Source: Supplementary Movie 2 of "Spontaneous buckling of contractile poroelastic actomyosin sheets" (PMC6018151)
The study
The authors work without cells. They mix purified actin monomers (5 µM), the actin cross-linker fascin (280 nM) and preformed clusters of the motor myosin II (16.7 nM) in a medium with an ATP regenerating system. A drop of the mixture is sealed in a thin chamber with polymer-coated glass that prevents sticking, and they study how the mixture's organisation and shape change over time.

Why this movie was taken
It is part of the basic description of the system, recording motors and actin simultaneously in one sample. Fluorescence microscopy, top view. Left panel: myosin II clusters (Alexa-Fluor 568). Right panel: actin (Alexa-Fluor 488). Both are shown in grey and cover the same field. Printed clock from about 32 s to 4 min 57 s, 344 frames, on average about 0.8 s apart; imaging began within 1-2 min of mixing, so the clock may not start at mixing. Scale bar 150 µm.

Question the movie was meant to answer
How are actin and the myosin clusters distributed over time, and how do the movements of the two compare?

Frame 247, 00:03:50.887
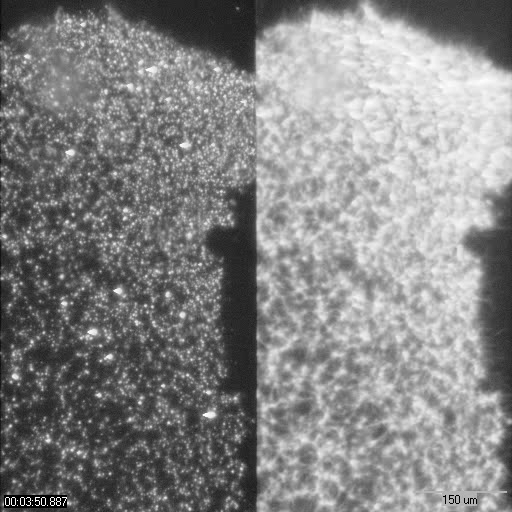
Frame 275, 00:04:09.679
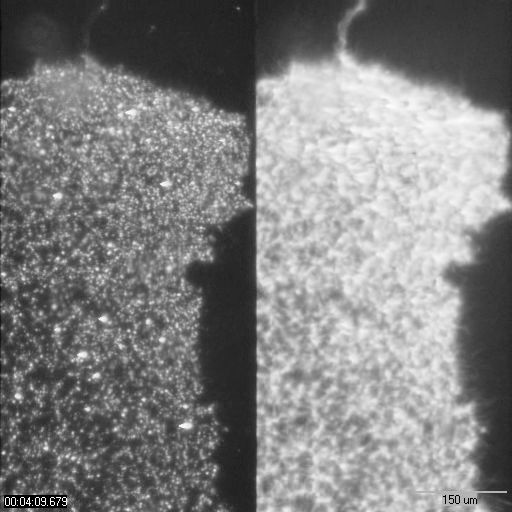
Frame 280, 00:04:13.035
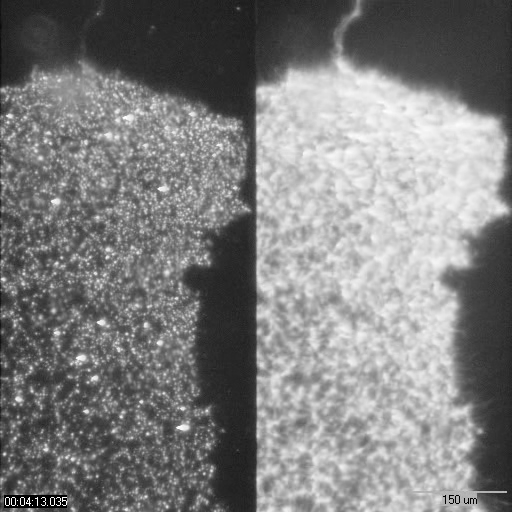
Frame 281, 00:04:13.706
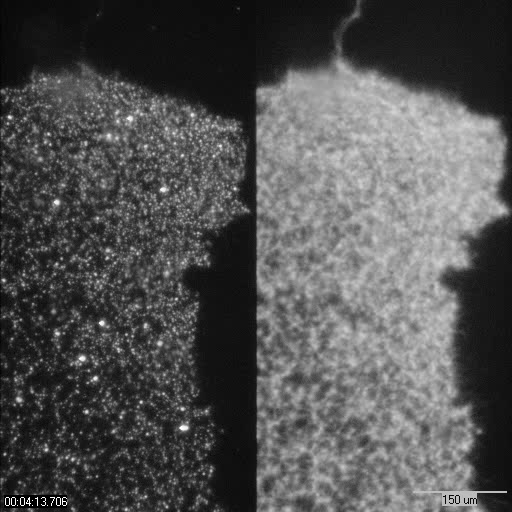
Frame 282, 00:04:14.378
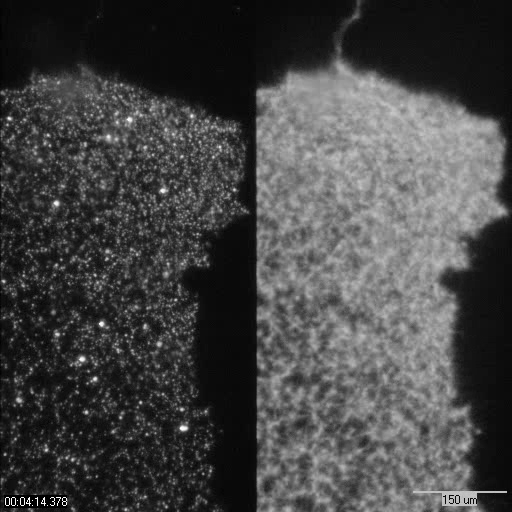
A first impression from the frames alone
Edge compaction is uneven: the lower right free margin looks much looser than the upper rim. Seen: the upper and upper-right rim is densely packed, but open pores extend close to the lower right margin, which also faces fluid. A stepped notch separates the two. This weakens a simple rule that every free edge drains and compacts first. Inference: the lower right margin may be a younger surface, exposed by a tear during the unrecorded 35 s, so it had less time to compact. Differences in thickness, original edge density or local drop geometry could do the same.

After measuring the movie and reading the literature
One gel edge compacts later than another
In one shrinking sheet of actin and myosin, one open edge is at first more porous than its neighbour but then shrinks about two to six times faster and catches up in density, so the difference is one of timing; why that edge is late was not recorded.

Not testable here: how the lower right edge arose, because 35 s are missing and frames 246 and 247 show opposite margins, and how thick the gel is. Everything below on this movie is one gel and one pair of margins.

A drop of actin, fascin and myosin forms a net that shrinks inward and squeezes out fluid. The first reader saw a packed upper rim and a loose margin below a notch, and suggested a tear.

The porosity difference is real. At frame 247, 35-55 um inside the edge, pores are 2.5-4 times deeper at the lower right. It survives illumination correction and the display change, and focus is alike. Density differs far less: 5-15% in actin at frame 247 and nothing by 344. The loose margin is no exception to edge-first compaction, since its pores are shallower at the edge than deep inside.

The margins are at different stages. Measured in the rims alone, the lower right loses area about 2-6 times faster than the upper rim, in 5 of 5 intervals and in both actin and myosin, for example -0.014 against -0.003 per second at first and -0.002 against -0.001 at the end in actin, where the error ranges touch. Against full catch-up, summed myosin signal stays 30-40% lower at the lower right (not flat-fielded).

Why it lags is inferred. Late onset on that side is favoured (about 55%). Before the gap, actin near the margin was already unequal, 86-93 against 60-66; but pore depth and myosin count did not separate those stretches. In Movie 3 the sectors that moved first had the densest rim (8 sectors of one gel, Spearman 0.90), weak because arrows are drawn on the image. Rims were uneven in 4 of 4 whole-gel movies, not flat-fielded, and the unevenness fell in 3 of 4; Movie 7 did not change. A tear (about 25%) predicts the same lag and is not excluded: the outline is stepped, an actin-poor patch had opened earlier, and the paper reports rare ruptures. Geometry, tether or thickness is about 15%.

The paper states edge-first compaction and later homogeneity, and shows this gel homogeneous before contraction, then with a dense lower band and stepped margin, without comparing margins. Light-activated gels are known to have lagging parts of an edge. What is left is a modest refinement: the radially symmetric picture hides unequal timing around this gel. Unbroken recording of an edge, with height, would decide the cause.

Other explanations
1. Edge newly exposed by a tear in the gap (about 25%). It would also lag and catch up, so the strain result does not separate it from the main cause. For: stepped notch and ragged outline; an actin-poor patch opened beside the star before contraction reached it (60.0 vs gel mean 72.7 at frame 206; 67.4 vs 67.0 at frame 1); the paper mentions very rare ruptures. Against: 246 and 247 show opposite margins, so no tear is seen; unequal margins exist before the gap by actin intensity; the edge already has a rim gradient, with rim strain below interior strain in 5 of 5 intervals, though a tear some tens of seconds old could have that too.
2. Local geometry, tether, rim folding or thickness (about 15%). For: cluster counts differ less than summed myosin; blurred patch and tether at top. Against: equal spot widths; in-plane strain truly differs.
3. Display, illumination or focus artefact (under 5%): survives flat-fielding, the display change, and is in both channels' motion.

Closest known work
Nearest: PMC6018151 (source, passages read): same gel, edge-first compaction then homogenisation, treated as uniform around the edge. PMC5067607 'Boundaries steer the contraction of active gels' (passages read): boundary shape makes parts of an edge lag (outer corners delayed) and ruptures redefine boundaries; light-activated gels, no comparison of pore size at two free edges. PMC3388086 (passages read): fascin-actin-myosin gels contract macroscopically; no margin comparison in the passages. PMC7173961 (search abstract only): symmetric or polar contraction centre in droplets. Left as new: only the measurement that two margins of one gel differ in porosity and that the looser one strains faster.

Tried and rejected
Following the edge through the gap: impossible. Defocus: spot widths alike. Display: tone curve non-linear, so normalised measures and frames after 281 used. First PIV failed on a software argument; the coarse rerun mixed margin and interior, so a margin-only run in both channels was added. Pore depth and myosin count did not separate the pre-gap margins. Movie 9 early frames and Movie 7 first frame: segmentation failed, not used.

